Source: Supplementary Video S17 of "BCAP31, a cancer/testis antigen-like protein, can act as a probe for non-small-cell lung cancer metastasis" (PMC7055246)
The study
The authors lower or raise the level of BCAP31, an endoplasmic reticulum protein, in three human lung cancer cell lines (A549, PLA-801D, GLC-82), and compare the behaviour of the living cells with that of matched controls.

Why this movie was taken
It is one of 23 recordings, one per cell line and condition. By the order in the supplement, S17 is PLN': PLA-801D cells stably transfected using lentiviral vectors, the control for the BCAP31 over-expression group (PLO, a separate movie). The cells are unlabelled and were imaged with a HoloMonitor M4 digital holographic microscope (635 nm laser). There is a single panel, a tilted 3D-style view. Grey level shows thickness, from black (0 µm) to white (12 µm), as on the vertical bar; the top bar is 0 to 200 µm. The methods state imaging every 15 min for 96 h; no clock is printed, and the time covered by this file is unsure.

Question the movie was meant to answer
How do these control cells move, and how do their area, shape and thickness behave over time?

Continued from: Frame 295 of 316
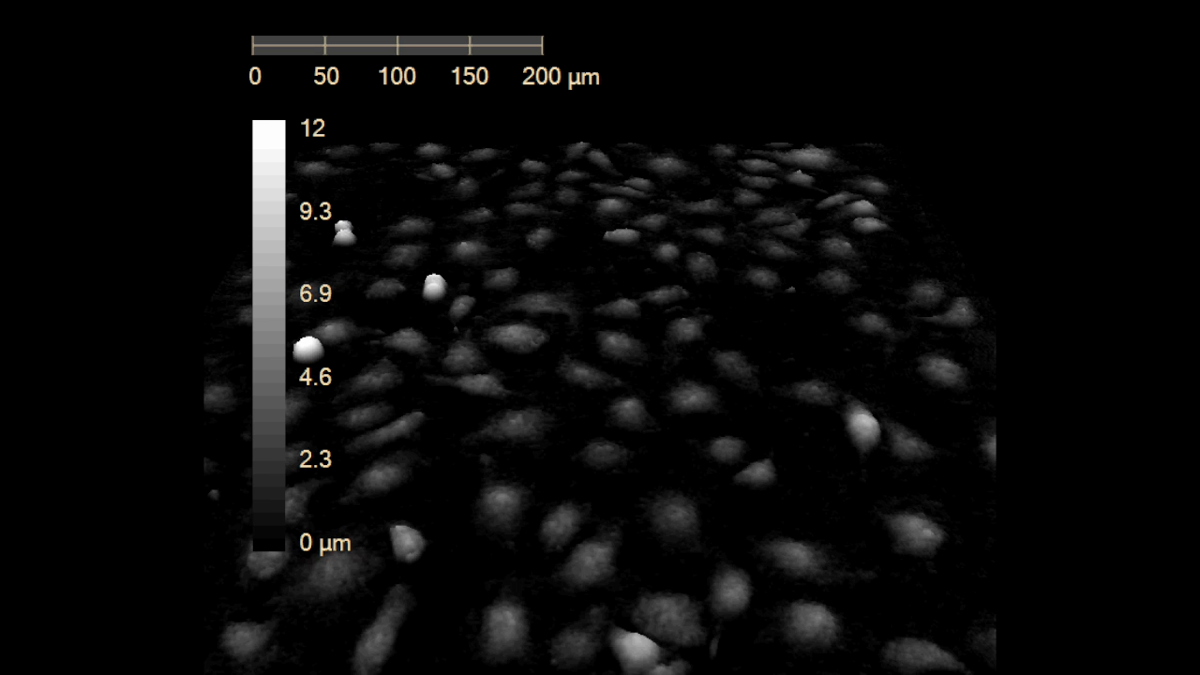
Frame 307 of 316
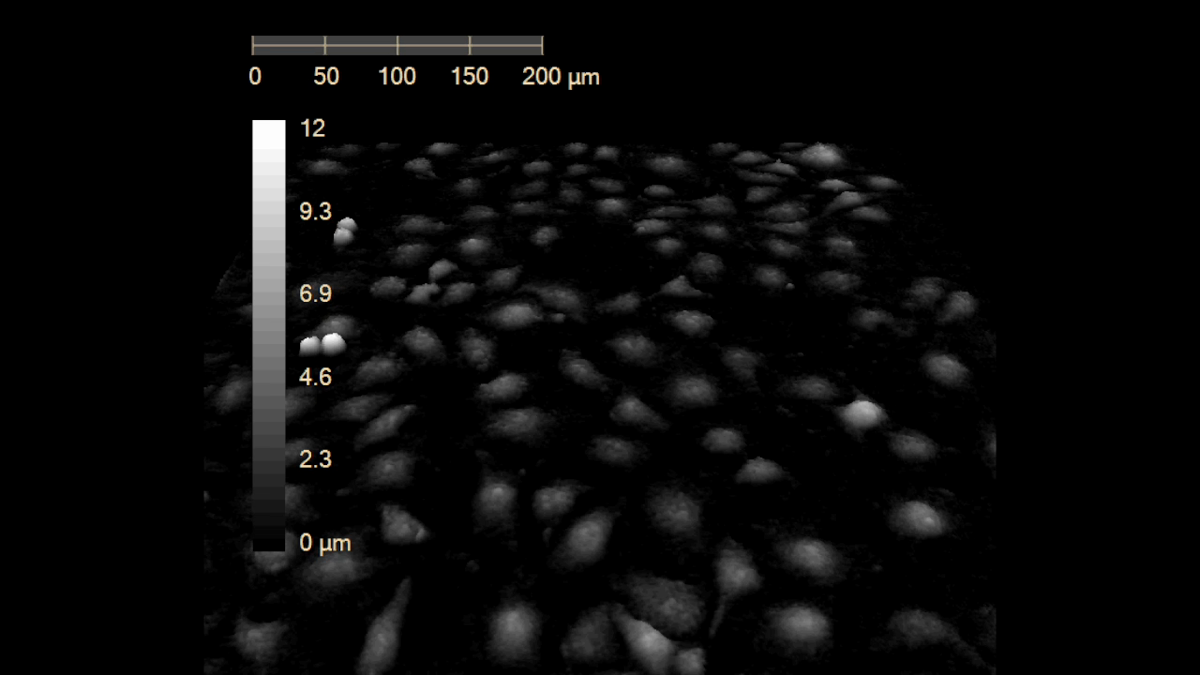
The left-edge cell finally divides, so its unusually long round phase was a slow mitosis and not a permanent arrest. Its sphere gives way to two touching daughters, both still near the top of the thickness scale. The two-lobed cell nearer the centre also completes cytokinesis. One daughter lowers first, while the other stays tall longer before becoming irregular and flat. The far-left pair divided earlier yet remains compact and in contact, so respreading is not set simply by time since cleavage; local adhesion may matter.

The thick left-foreground cell lowers and broadens into a triangle without dividing, favouring reversible contraction, whereas the oval cell on the right becomes rounder and stays thick, possibly nearing mitosis. Left of centre, the cell with two processes withdraws both into a short body. Near the front, one cell extends a narrow tail and a thick neighbour lengthens into a spindle, so interphase remodelling continues with little clear travel.

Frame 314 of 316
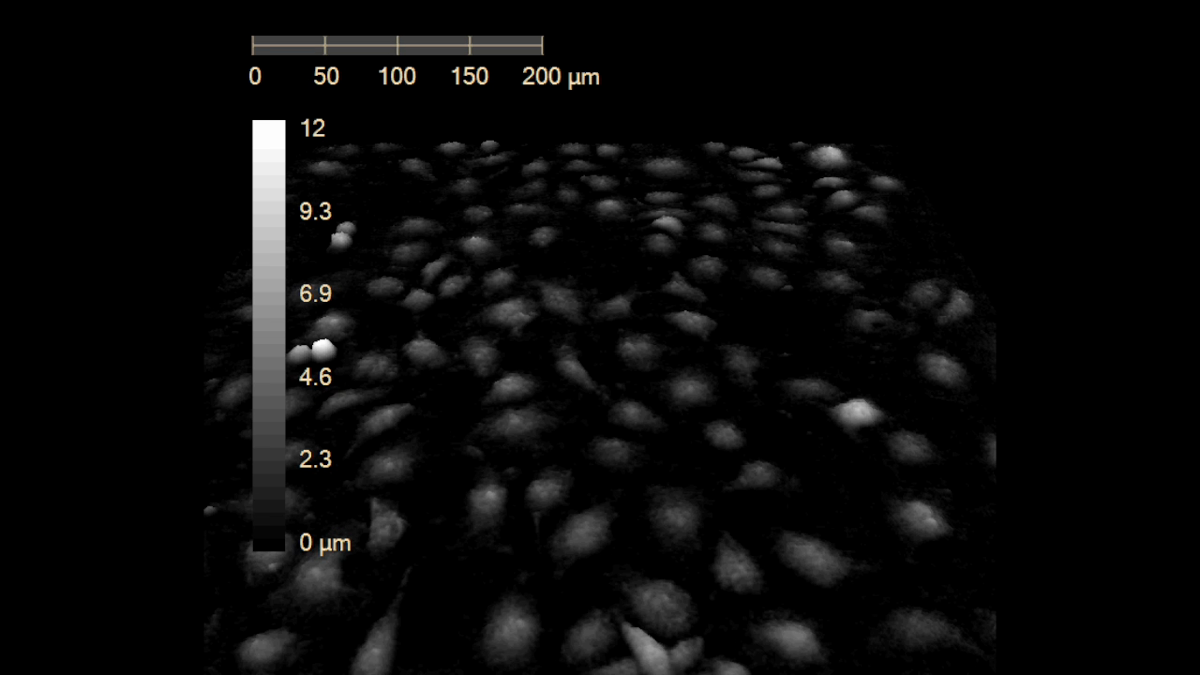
The recent divisions move from cleavage toward respreading, each at its own rate. The left-edge daughters stay in contact, but one has clearly lost height while its sister remains near the top of the scale. The far-left pair is slightly lower yet still compact and touching, so its adhesions are probably re-forming slowly. The thick cell on the right keeps its height without a furrow, leaving mitotic entry and simple contraction both open.

Interphase cells keep rebuilding their polarity. Near the front, the cell that had just extended a narrow tail has lost it and become pointed on the opposite side, while another sends out a fine process. Left of centre, the cell that had withdrawn both processes or a close neighbour stretches into a spindle. The left-foreground triangle narrows and turns upright, still undivided.

Compared with the sparse start, cells now cover about a quarter more of the view, and the gain is largest across the once open middle. Repeated division and spreading into free substrate both fit. Gaps remain, and most shape change still brings little clear travel.

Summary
These control PLA-801D cells combine continual remodelling of cell shape with repeated division. Interphase cells form low domes or spindles, extend and withdraw processes, and change axis, probably through actin protrusion, adhesion turnover and myosin contraction. Dividing cells give up their spread base, round to near 12 µm, cleave, then flatten.

The field is sparse at frame 1. The first completed division appears by frame 13, three more by 31, and a burst runs from 61 to 97. The mid-field cluster disperses by 121. A large cell probably divides three ways by 169, and the lobes partly respread by 187. Interphase reshaping dominates from 241 to 259, then a long-compact cell rounds and cleaves by 271 and several others divide by 307. By 314 cells cover about a quarter more of the view. I saw no unequivocal death. The file holds 53 pictures, each shown for six frames. If the stated 15 min separates them, it spans about 13 h and not 96 h; the modest growth and the one or two pictures most cells spend rounded fit that, but no clock confirms it.

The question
The movie answers this partly. Most interphase cells reshape with little clear travel. Exceptions are a left-centre daughter that breaks away (frames 61–79) and a front cell that moves more than its own width and draws in its tail (121–145). Shared drift is confined mainly to frames 1–31 and a few later jumps (near 127, 259, 283 and 307), so these movements are real, but the tilted view prevents reliable speeds.

Shape cycles between dome, spindle and tailed forms (241–314). Footprint and thickness usually change in opposite directions: cells narrow and thicken at mitosis or contraction, then daughters spread and lower (61–97, 205–223, 259–283). Detected cells rise from about 70 to 85–95 while covered area rises by about 27%, so mean visible area per cell changes little. Median peak height falls from about 4 µm to 3.3–3.6 µm by frame 98 and then stays there. The separate PLO recording shows the same kinds of behaviour, often with more tall cells late on. One field each, with different starting densities, cannot show an effect of BCAP31.

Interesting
First, one very large rounded cell becomes three thick lobes (145–169), which partly respread by 187. This could be a multipolar mitosis followed by fusion of two daughters: one body is lost, and the resulting dome holds roughly one and a half times the summed thickness of its neighbours (205). Confidence is moderate, since an earlier three-lobed figure resolved into two, overlap could hide a cell, and the round phase was not prolonged as in multipolar mitoses elsewhere (PMC2289843). Labelled histone, tubulin and centrin with lineage tracking would test it.

Second, sisters and neighbouring families respread at different rates. The mid-field daughters stayed compact until a flat neighbour drew in (61–79), and one left-edge daughter flattened before its sister (314). Access to substrate or adhesion inheritance could matter. The unequal timing is clear, the cause is not. Isolated cells on micropatterns, with paxillin imaging, would separate these.

Third, compaction varies in duration and outcome. One cell rounded, divided and flattened within 205–223; the left-edge cell stayed round from about 265 to 295 before dividing by 307; the cell right of mid-field thickened slowly from 4 to 7 µm (97–253) before rounding and dividing (259–271); others relaxed undivided (121–133, 223–241). Another, half hidden by the thickness bar, looked tall for much of 49–181, then lowered without a visible cleavage. Variable mitotic checkpoint timing and reversible contractility could both contribute. Confidence is moderate. Cell-cycle and histone reporters, with mild myosin inhibition, would distinguish them.

